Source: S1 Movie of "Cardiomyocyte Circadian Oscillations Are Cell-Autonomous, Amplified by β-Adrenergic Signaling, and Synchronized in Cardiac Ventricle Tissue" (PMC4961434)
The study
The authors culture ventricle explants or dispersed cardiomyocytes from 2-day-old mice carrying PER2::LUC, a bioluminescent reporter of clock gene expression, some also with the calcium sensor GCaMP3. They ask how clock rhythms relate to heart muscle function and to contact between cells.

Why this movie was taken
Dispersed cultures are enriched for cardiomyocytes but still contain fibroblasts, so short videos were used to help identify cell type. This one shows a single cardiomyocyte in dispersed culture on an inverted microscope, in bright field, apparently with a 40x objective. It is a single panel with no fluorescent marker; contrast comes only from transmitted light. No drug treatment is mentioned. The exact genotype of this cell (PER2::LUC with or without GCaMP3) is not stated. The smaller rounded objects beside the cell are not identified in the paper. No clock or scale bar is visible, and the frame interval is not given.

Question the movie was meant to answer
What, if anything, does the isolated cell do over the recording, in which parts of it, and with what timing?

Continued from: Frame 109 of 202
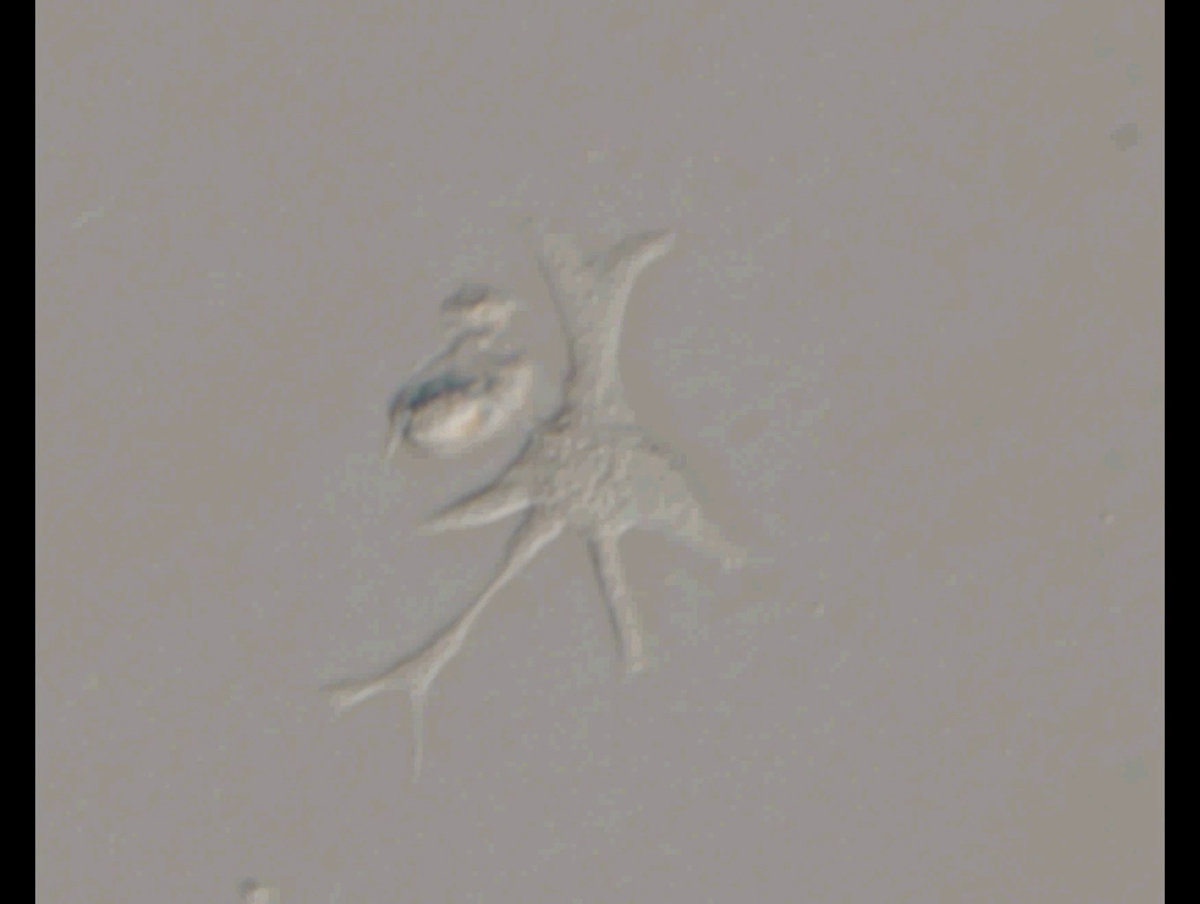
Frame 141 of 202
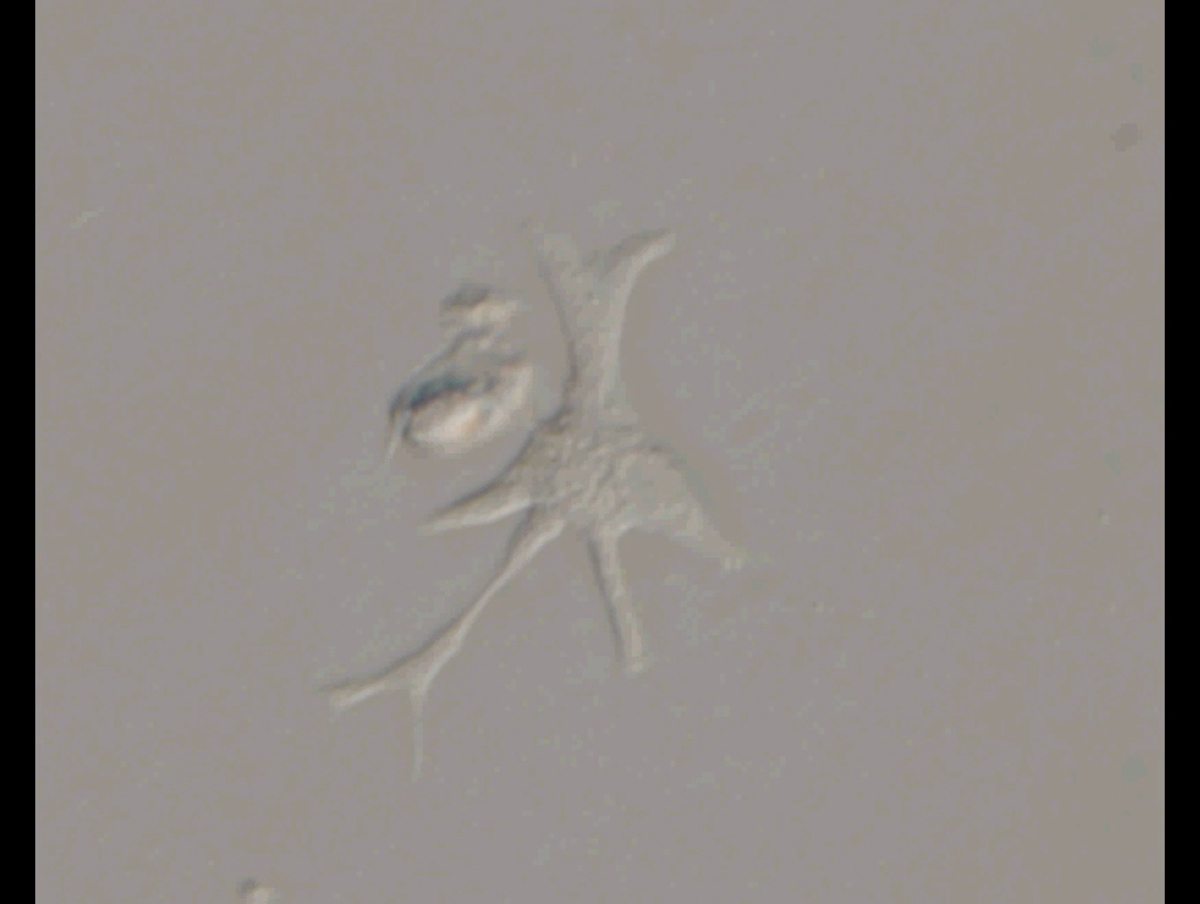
The cardiomyocyte is contracted again, in the second frame of this beat, with neck and arm roots drawn toward the body. Its rhythm slowed and then recovered over this interval: after the beat that began at frame 109, the next peaks came near frames 119 and 129, then near 135 and now 141. The two long gaps of nine and ten frames are the longest pauses of the recording so far.

The contractions on either side of the pauses are as large as the others, so the cell's pacing changes while its force-making does not visibly weaken. During the first pause, at frame 114, the neck junction alone shifts slightly toward the forked arm without a full beat. That may be a local contraction that failed to spread, although it is small. Spontaneous depolarisation probably reached threshold later here, but voltage and calcium are not reported. The prongs of the forked arm, the branched tip and the flap tip still hold, so no attachment has given way.

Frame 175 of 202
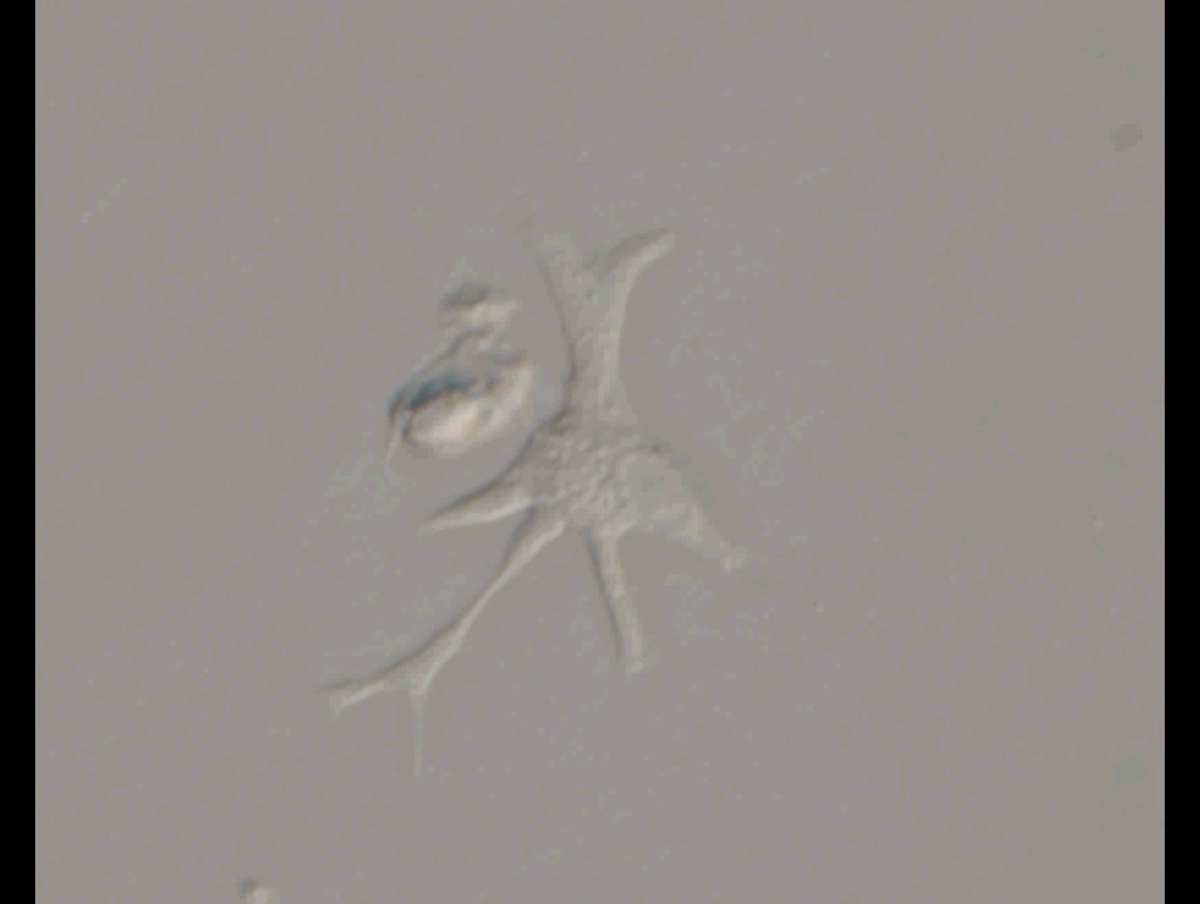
The cardiomyocyte is at the height of another contraction, with the neck pulled toward the body and the thin and short arm roots drawn in. Its rhythm has quickened again after the slow stretch before frame 135. Beats peak near frames 146, 151, 157, 163, 171 and 175, so the gaps run from about four to eight frames.

The last beat comes only about four frames after its predecessor yet has a full stroke, so the cell had probably recovered enough releasable calcium within that short rest. Before several beats, at frames 150, 156 and 162, the neck junction first moves toward the forked arm and is then pulled back as the rest of the body shortens. The order therefore recurs late in the recording. The forked prongs, branched tip and flap tip move little, while the short arm is still drawn in along most of its length. Full relaxation between beats leaves no contracture or visible fatigue.

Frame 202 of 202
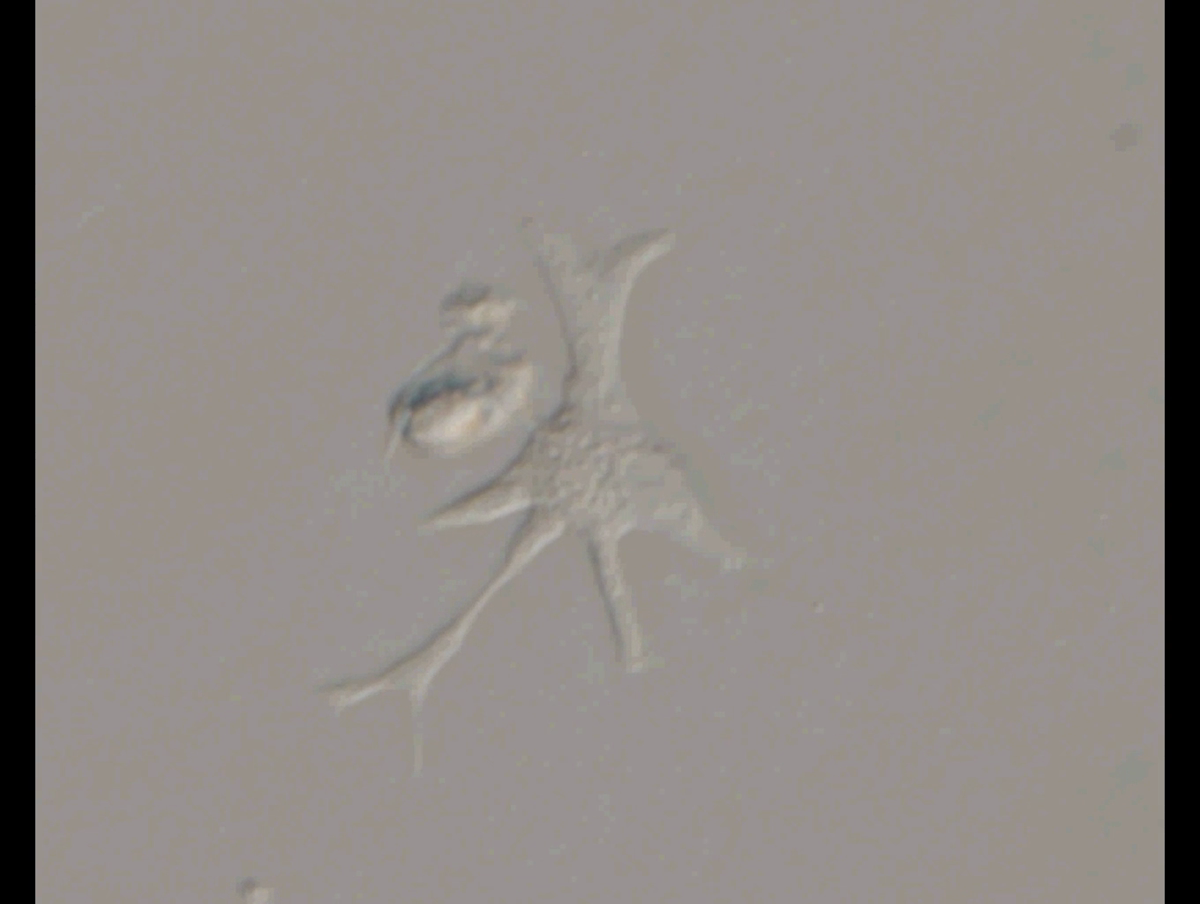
The cardiomyocyte ends the recording part-way through relaxing from a beat that peaked one frame earlier. The straight arm's root is already back in place, while the neck of the forked arm and the roots of the thin and short arms are still drawn toward the body. Relaxation is therefore not simultaneous everywhere, perhaps because the arms differ in stiffness or attachment.

The cell has kept beating through this last stretch, near frames 179, 185, 191, 195 and 201, with gaps of four to six frames. Each shortening appears within about one frame and is gone one or two frames later, so the sampling is too coarse to say whether contraction or relaxation is faster. The short arm's outer part now rests very slightly nearer the neck than it did earlier, as if its weaker attachment were giving a little. The other arm tips show no comparable sideways shift. Repeated, fully reversible twitching supports the authors' identification of a cardiomyocyte, and the wall-clock rate remains unknown.

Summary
The isolated cardiomyocyte beats from the first frame to the last. In each beat the neck of the forked arm and the roots of the thin, short and straight arms converge on the granular body, each by up to about 1% of the cell's span, then return. The neck and the straight arm's root come about 2 to 3% closer together. The rounded neighbours and a speck on the dish do not move with the beat, so neither drift nor compression explains it.

Movement fades along the anchored arms: the thin arm's root travels several times farther than its middle, and its tip barely moves. The body probably shortens against fixed adhesions and stretches the arms. The short arm slides along most of its length, so it is probably less well attached. In heart muscle this cycle is driven by calcium release and removal, but nothing here reports calcium. The cell neither crawls nor goes into contracture, and its beats do not weaken.

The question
Answered, except for clock time. The cell is contracted in frame 1, and 34 more beats peak between frames 6 and 201. The gaps are 4 to 10 frames, on average 5.9, and vary by about a quarter of that mean; sampling at whole frames adds part of this scatter. The longest pauses are around frames 110 to 129, and there is no steady speeding, slowing or stopping. Each shortening lasts about one or two frames, so the cell is shortened in nearly a third of all frames.

The movement is strongest in the neck, the body and the arm roots, and weakest in the anchored tips and the flap. Without a frame interval I cannot give beats per minute, and the sampling is too coarse to compare contraction with relaxation. Repeated, rapid, reversible shortening identifies a muscle cell and not a fibroblast.

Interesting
1. The cell's rhythm is uneven although its stroke size is steady, so pacing may vary more than force. In isolated rat myocytes beating frequency fluctuated by about 50%, falling to about 10% in nine-cell networks [PMC1164432], so lack of coupled neighbours may contribute. Confidence is high for the unevenness in frames and low for the cause. Fast voltage or GCaMP3 imaging of single and paired cells, with and without a gap junction blocker, would test this.

2. The cell seems to contract in two steps. In about a dozen beats, clearly at frames 46, 75, 90 and 156, the neck junction and upper body first move toward the forked arm, then are pulled back one frame later as the neck and arms are drawn in. Near frames 60 and 114 a smaller first step occurs without a full beat. Contraction may start near the base of the forked arm and sometimes fail to spread. Confidence is moderate for the order, low for the cause and for the frame 114 event. Fast calcium imaging of such a cell would show whether the signal starts there.

3. The cell has a many-armed outline that could suggest a fibroblast, yet it beats. It may be an immature myocyte that remodelled as it spread, so shape alone could misclassify cells. Confidence is high for beating and low for the explanation. Filming cells and then staining for troponin T, vimentin and vinculin would show how outline, beating, identity and attachment agree.

